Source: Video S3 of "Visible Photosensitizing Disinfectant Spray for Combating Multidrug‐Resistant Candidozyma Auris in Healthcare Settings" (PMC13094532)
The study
The authors made TB, a light-activated compound (photosensitizer) used as a disinfectant spray, and test what it does to the yeast Candidozyma auris, a drug-resistant hospital fungus that forms biofilms on surfaces.

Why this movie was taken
It is one of four matched movies of yeast cells on a confocal dish (PBS or TB, each in the dark or with white light). Here the cells received PBS without TB and white light (80 mW cm-2, 20 min), so it is the light-only control. Dishes were pre-coated with serum. After treatment the cells were mixed and filmed at once, by time-lapse for 5 min according to the methods; no clock is printed. Single panel, grey image with no fluorescent marker described. Individual cells were tracked with NIS-Elements software; the coloured outlines appear to be its tracking marks, and the paper gives no meaning for each colour. Scale bar 10 µm.

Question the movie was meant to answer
How, if at all, do individual yeast cells move on the dish surface after white light without the compound?

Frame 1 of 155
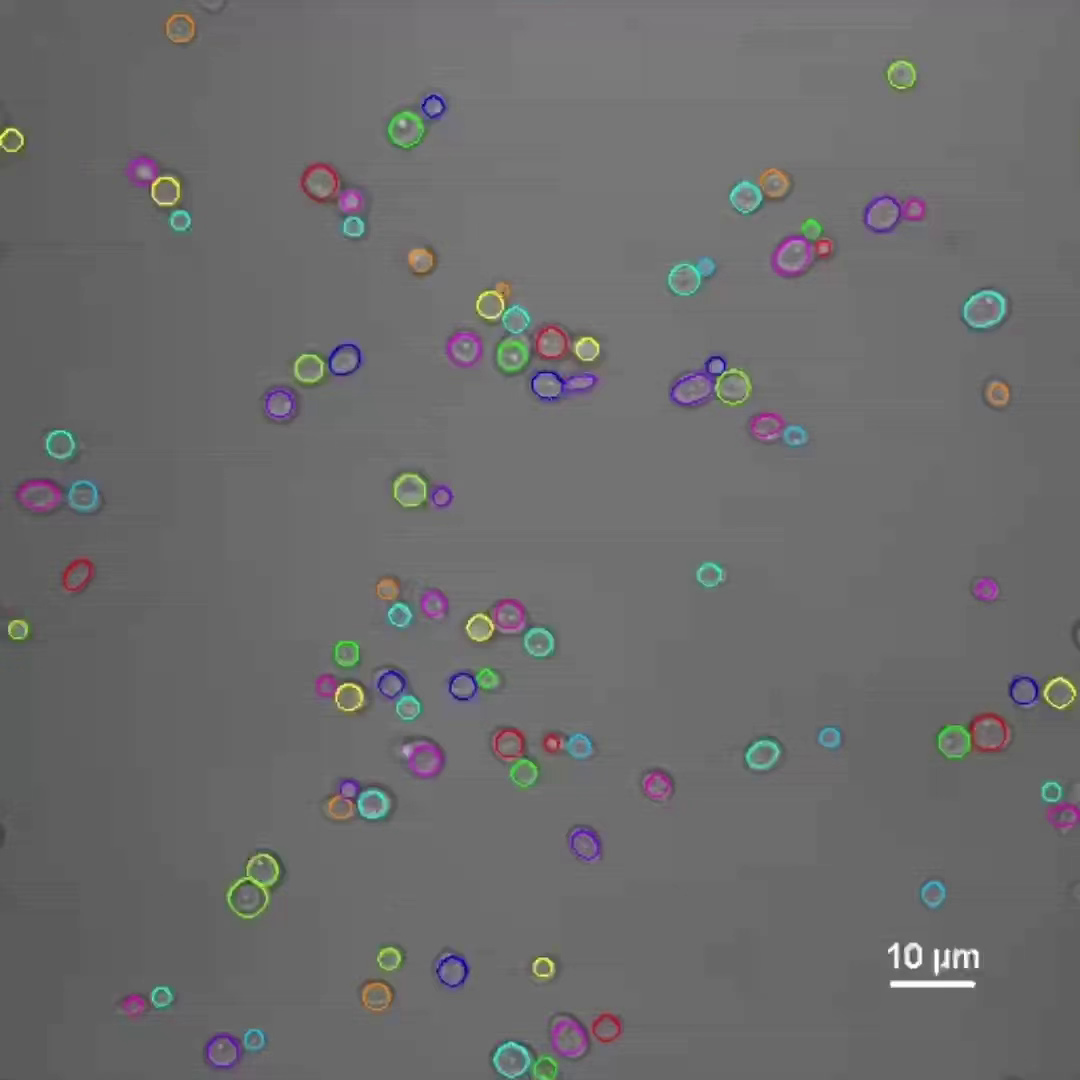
These are *Candidozyma auris* yeasts, walled, budding cells with no flagella and no crawling machinery. A live cell can therefore change place only passively, through settling, liquid flow or Brownian jostling, unless it is held down. Its grip comes from the cell wall: in other work, surface adhesins such as Scf1 and Als-family proteins bind plastic and host proteins, the first step toward a biofilm. The serum coat here probably offers such proteins as anchors.

The experiment asks whether white light alone alters that hold. Without TB, the cells have only natural absorbers such as flavins and porphyrins, so little oxidative damage is expected, though the light dose could still have some effect. A loose cell of this size could diffuse several micrometres in five minutes, whereas a tethered one should only jiggle in place.

At the start, the cells lie scattered as singles, pairs and small groups, with no continuous biofilm. They are round to oval, roughly 2–5 µm across, with intact-looking outlines. Many larger cells carry a smaller neighbour, probably a bud or unseparated daughter, although the tracking outlines separate them and some may simply be touching. One frame cannot tell adhered cells from merely settled ones, nor show viability; their coming displacement will test attachment.

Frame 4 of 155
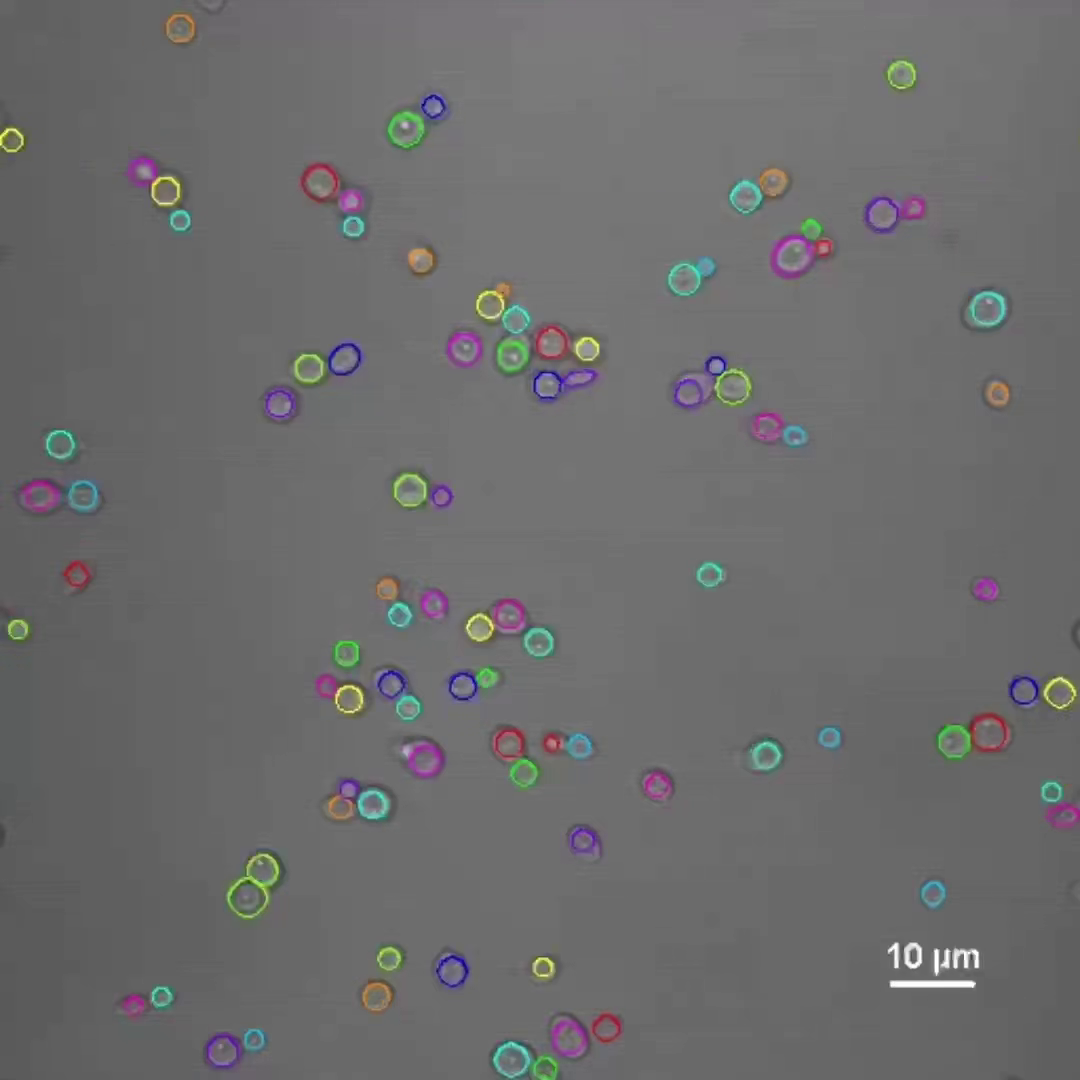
The yeasts hold their places: singles, pairs and clusters all keep their arrangement, and no cell leaves, arrives or separates from its neighbour. A few oval cells seem to round up or shrink, but only their tracking outlines were redrawn. The original oval body is still visible around the new, smaller circle, so neither turgor loss nor division is indicated.

If the frames span the stated five minutes evenly, about six seconds have passed. A free, yeast-sized particle near a surface would typically diffuse about a micrometre in that time, yet most cells shift by no more than a few tenths. This weakly favours restraint, probably by wall adhesins binding the serum coat, though gravity and close contact with the glass could also slow them. The slender cell in the central cluster may have tilted slightly, as a cell anchored at one end could, but its outline change is too small to be sure.

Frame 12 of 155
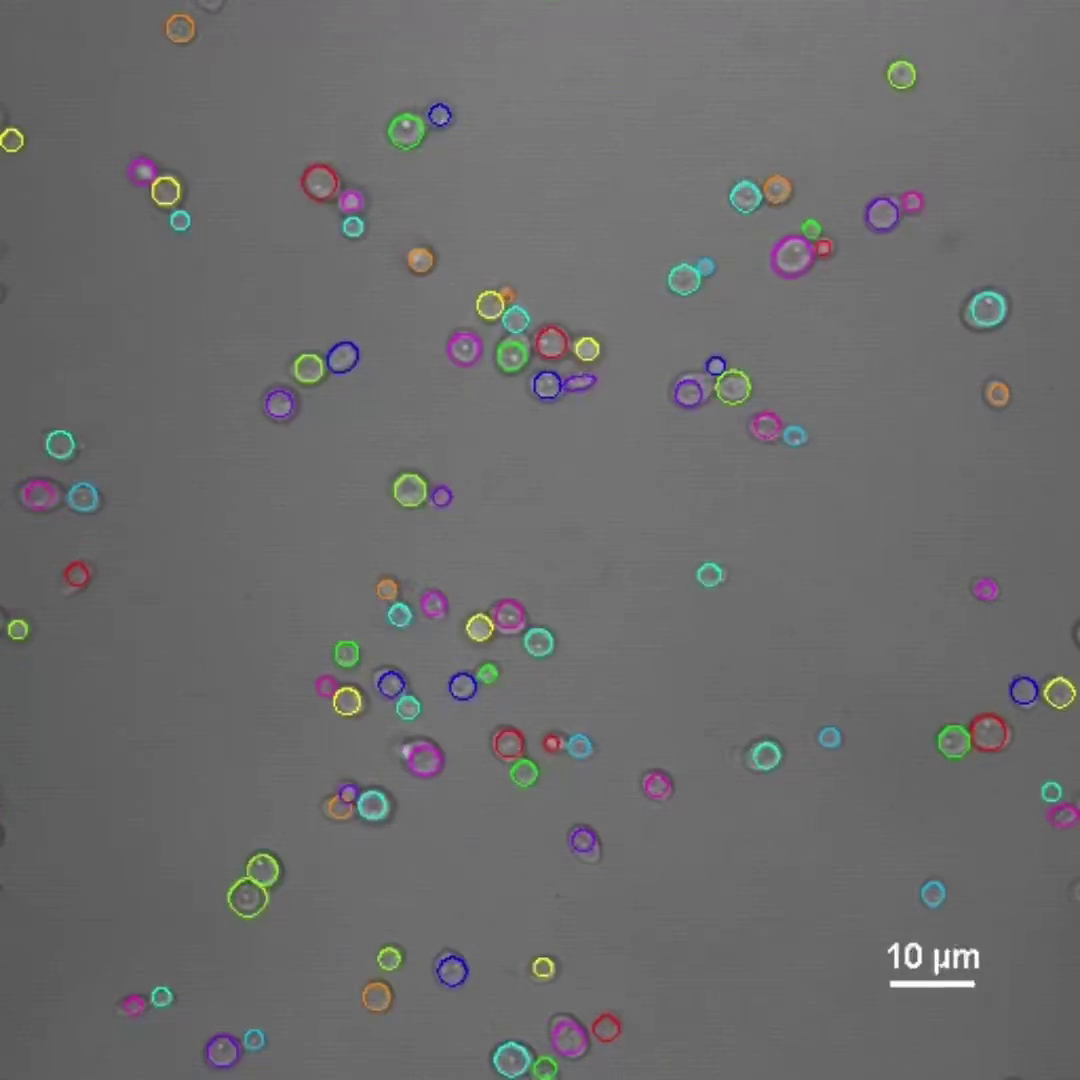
The small cells now swing while the large ones stay put, so the surface seems to hold large cells while their partners keep some rotational freedom. Near the top, the small neighbour of a large round cell moves about 1.2 µm around it, and in a pair further right, one cell moves about 1 µm around the other. Both keep nearly the same spacing to their partner. The slender cell in the central cluster also lies flatter with its inner end in place, which strengthens the tilt suspected earlier.

Both swings, and a smaller one of about 0.8 µm by the smallest cell of the central cluster, are clockwise and carry the cells the same way, so a weak flow could contribute; the still cells around them rule out stage drift. Brownian pivoting about one contact explains it equally well: an unseparated mother–daughter junction or an adhesin bond, with the small cell itself poorly fixed to the serum coat. The shifts appear together in one step and then pause, so the movie probably repeats images between recorded time points, making speeds and the earlier six-second estimate uncertain.

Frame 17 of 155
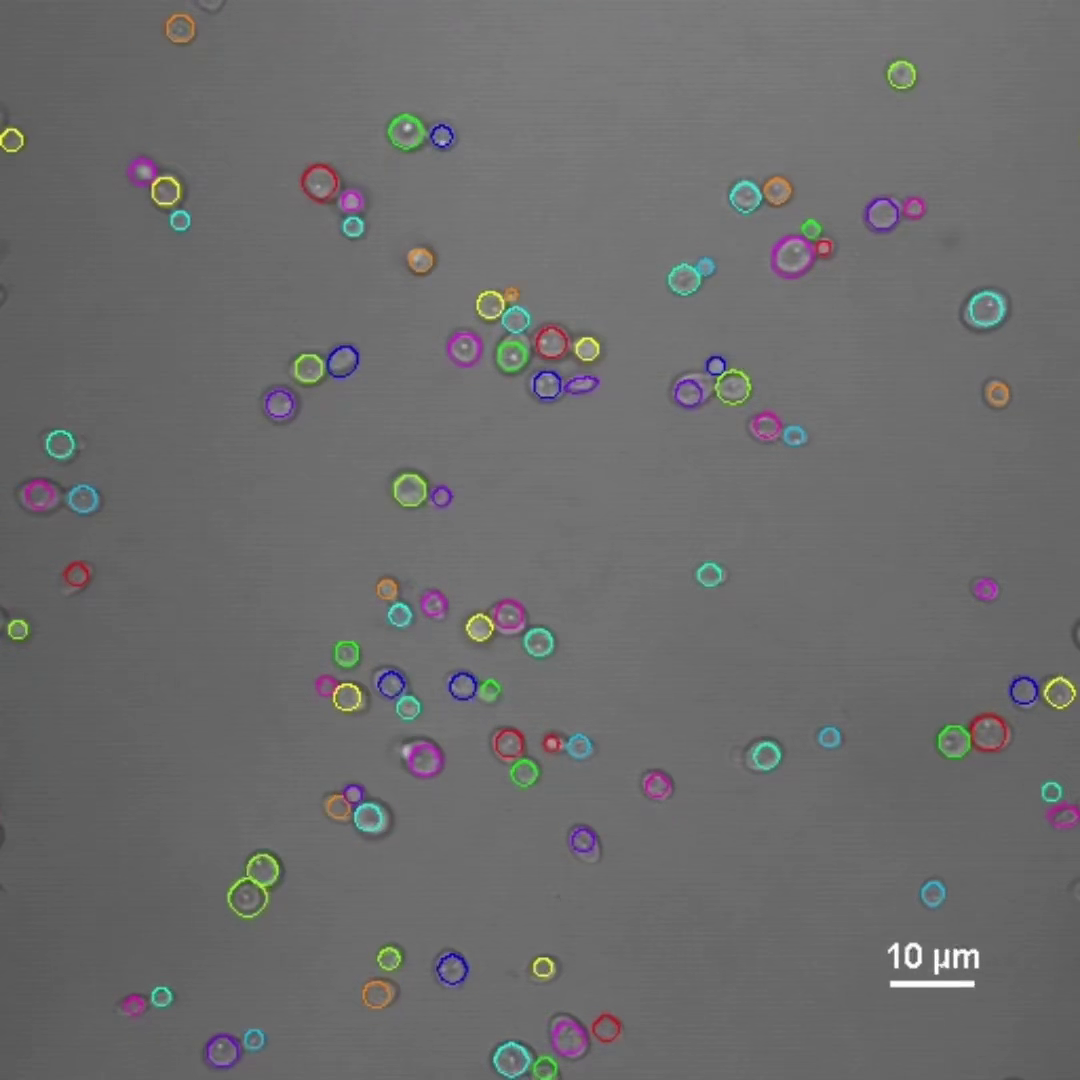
The yeasts keep pivoting about contacts with their neighbours, without travelling across the dish. The small partner of the large cell at the top swings about 2.5 µm in one step, and the small partner of a mid-sized cell below centre moves about 1.9 µm in two. Each keeps its spacing to its larger cell. A lower triplet turns as a group, about 22° clockwise in two steps: its largest cell moves about 1.5 µm and one small cell about 1 µm around the other small cell, which stays still. My earlier split between fixed large cells and loose small ones was therefore too simple. Which cell is anchored probably depends on how much of its wall is bonded to the serum coat, not size alone.

These moves share a direction, so weak flow could add to Brownian motion, but most cells, including isolated ones, barely shift and a few move otherwise. Movement comes in steps about four frames apart, supporting repeated images. Nothing detaches, as expected if adhesion survives light alone.

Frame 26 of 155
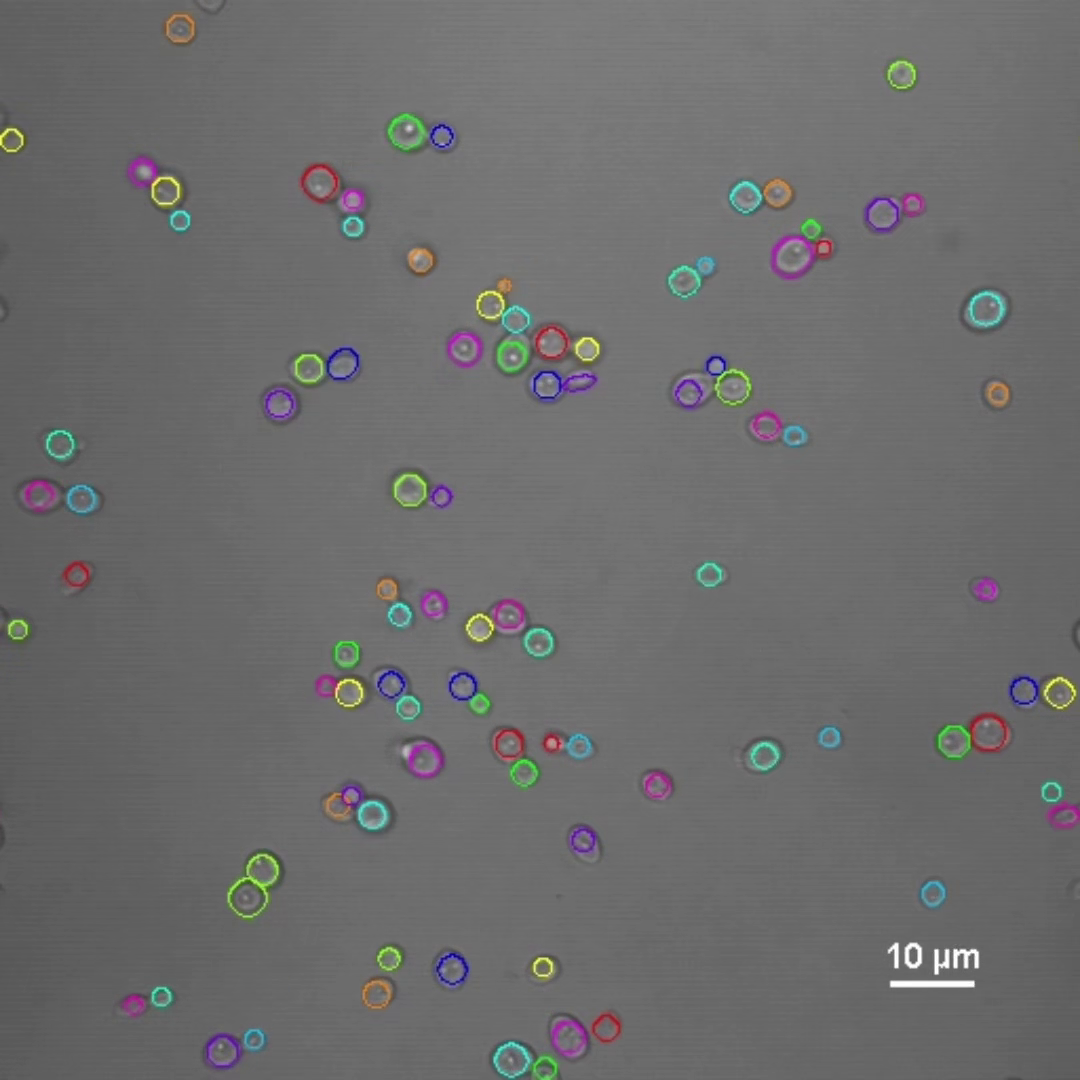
The yeasts keep rocking about fixed contacts, and the new swings weaken the weak-flow idea from my last note. The small partner of the mid-sized cell below centre rotates about 2.1 µm around it, roughly 40°. The smallest cell in the central cluster moves about 1.4 µm around its neighbour in a diverging direction. Both stay at nearly constant spacing from a partner whose centre barely moves, as expected for thermal rotation about a bud neck or adhesive contact. The slender cell also tips slightly back up, and such reversible rocking needs no active motility.

Each of the two large swings builds up in two same-direction steps about five frames apart. If these steps are recorded time points spread evenly over five minutes, each lasts roughly 8 s, long enough for Brownian motion to produce a 1–2 µm swing.

Isolated cells remain in place and nothing detaches, so the population still looks surface-held after light alone, probably through wall adhesins on serum.

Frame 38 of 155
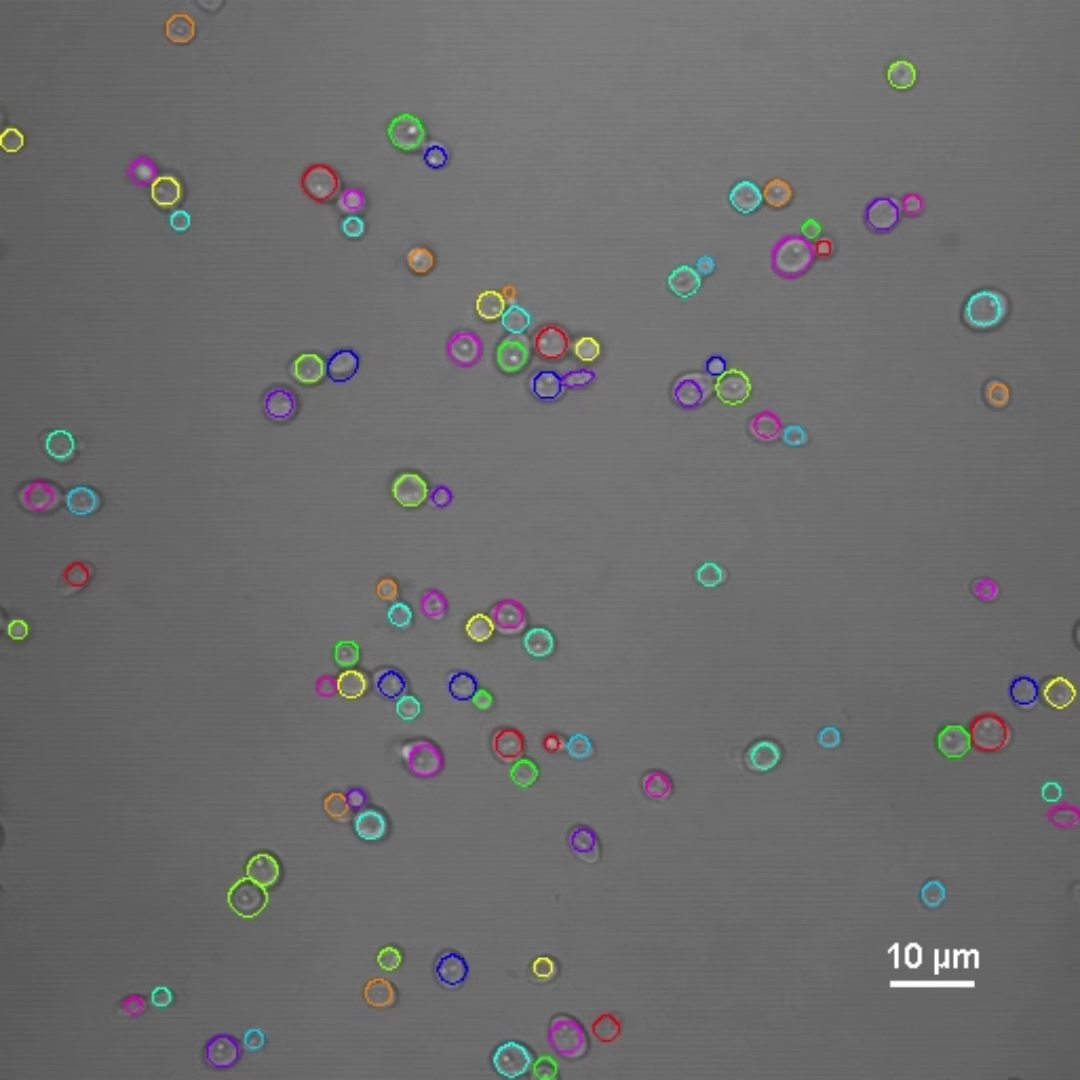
The same few yeasts keep swinging while isolated cells stay within about 0.2 µm, so mobility looks like a lasting property of how each cell is bonded. The small partner of the large top cell swings about 2.5 µm (some 35°) around it, mostly in one step, at nearly constant spacing. In the left-central cluster, a mid-sized cell shifts about 1 µm over several steps around its small, fixed neighbour. The lower triplet again turns as a group, about 17° clockwise and mostly at the end, around the same still small cell; its largest cell moves about 1.2 µm. These again show small cells serving as anchors.

Neighbouring movers go opposite ways, so thermal rocking about a bud neck or adhesin contact remains the best explanation. The partner of the mid-sized cell below centre swung about 1.3 µm and came partly back, while its outline lagged behind; track lengths may therefore miss some real motion.

No cell detaches, as expected if light alone leaves adhesion intact.

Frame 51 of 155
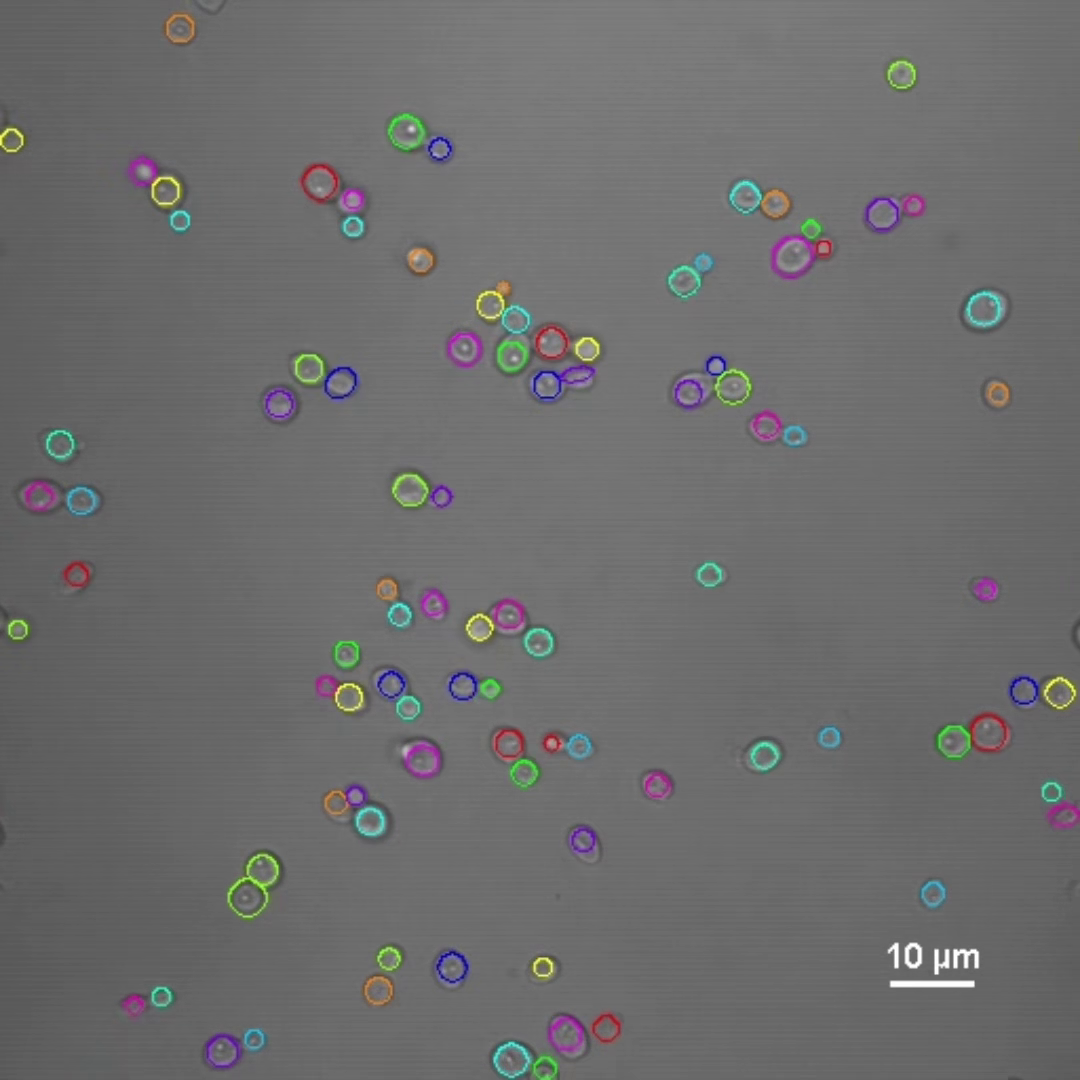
The yeasts show both reversible rocking and stepwise turning about a fixed contact, still without travelling. The small partner of the large top cell swung one way, then about 2.5 µm back past its start in the last step. The small partner of the mid-sized cell below centre also dipped, then swung back and beyond, as expected for thermal pivoting.

In a left-central pair, one cell turns about 2 µm around its stationary neighbour in three same-direction steps at constant spacing. Three steps fit a random walk, so this does not imply motility.

In the left-central cluster, the mid-sized cell again pivots about its small anchor, moving about 1.5 µm away from a second neighbour and widening a narrow gap. Those two were therefore probably just close, not joined by a bud neck, whereas the small anchor may be a daughter or an adhesin-bonded cell.

Isolated cells remain fixed and none leaves the surface, consistent with adhesion surviving light alone.

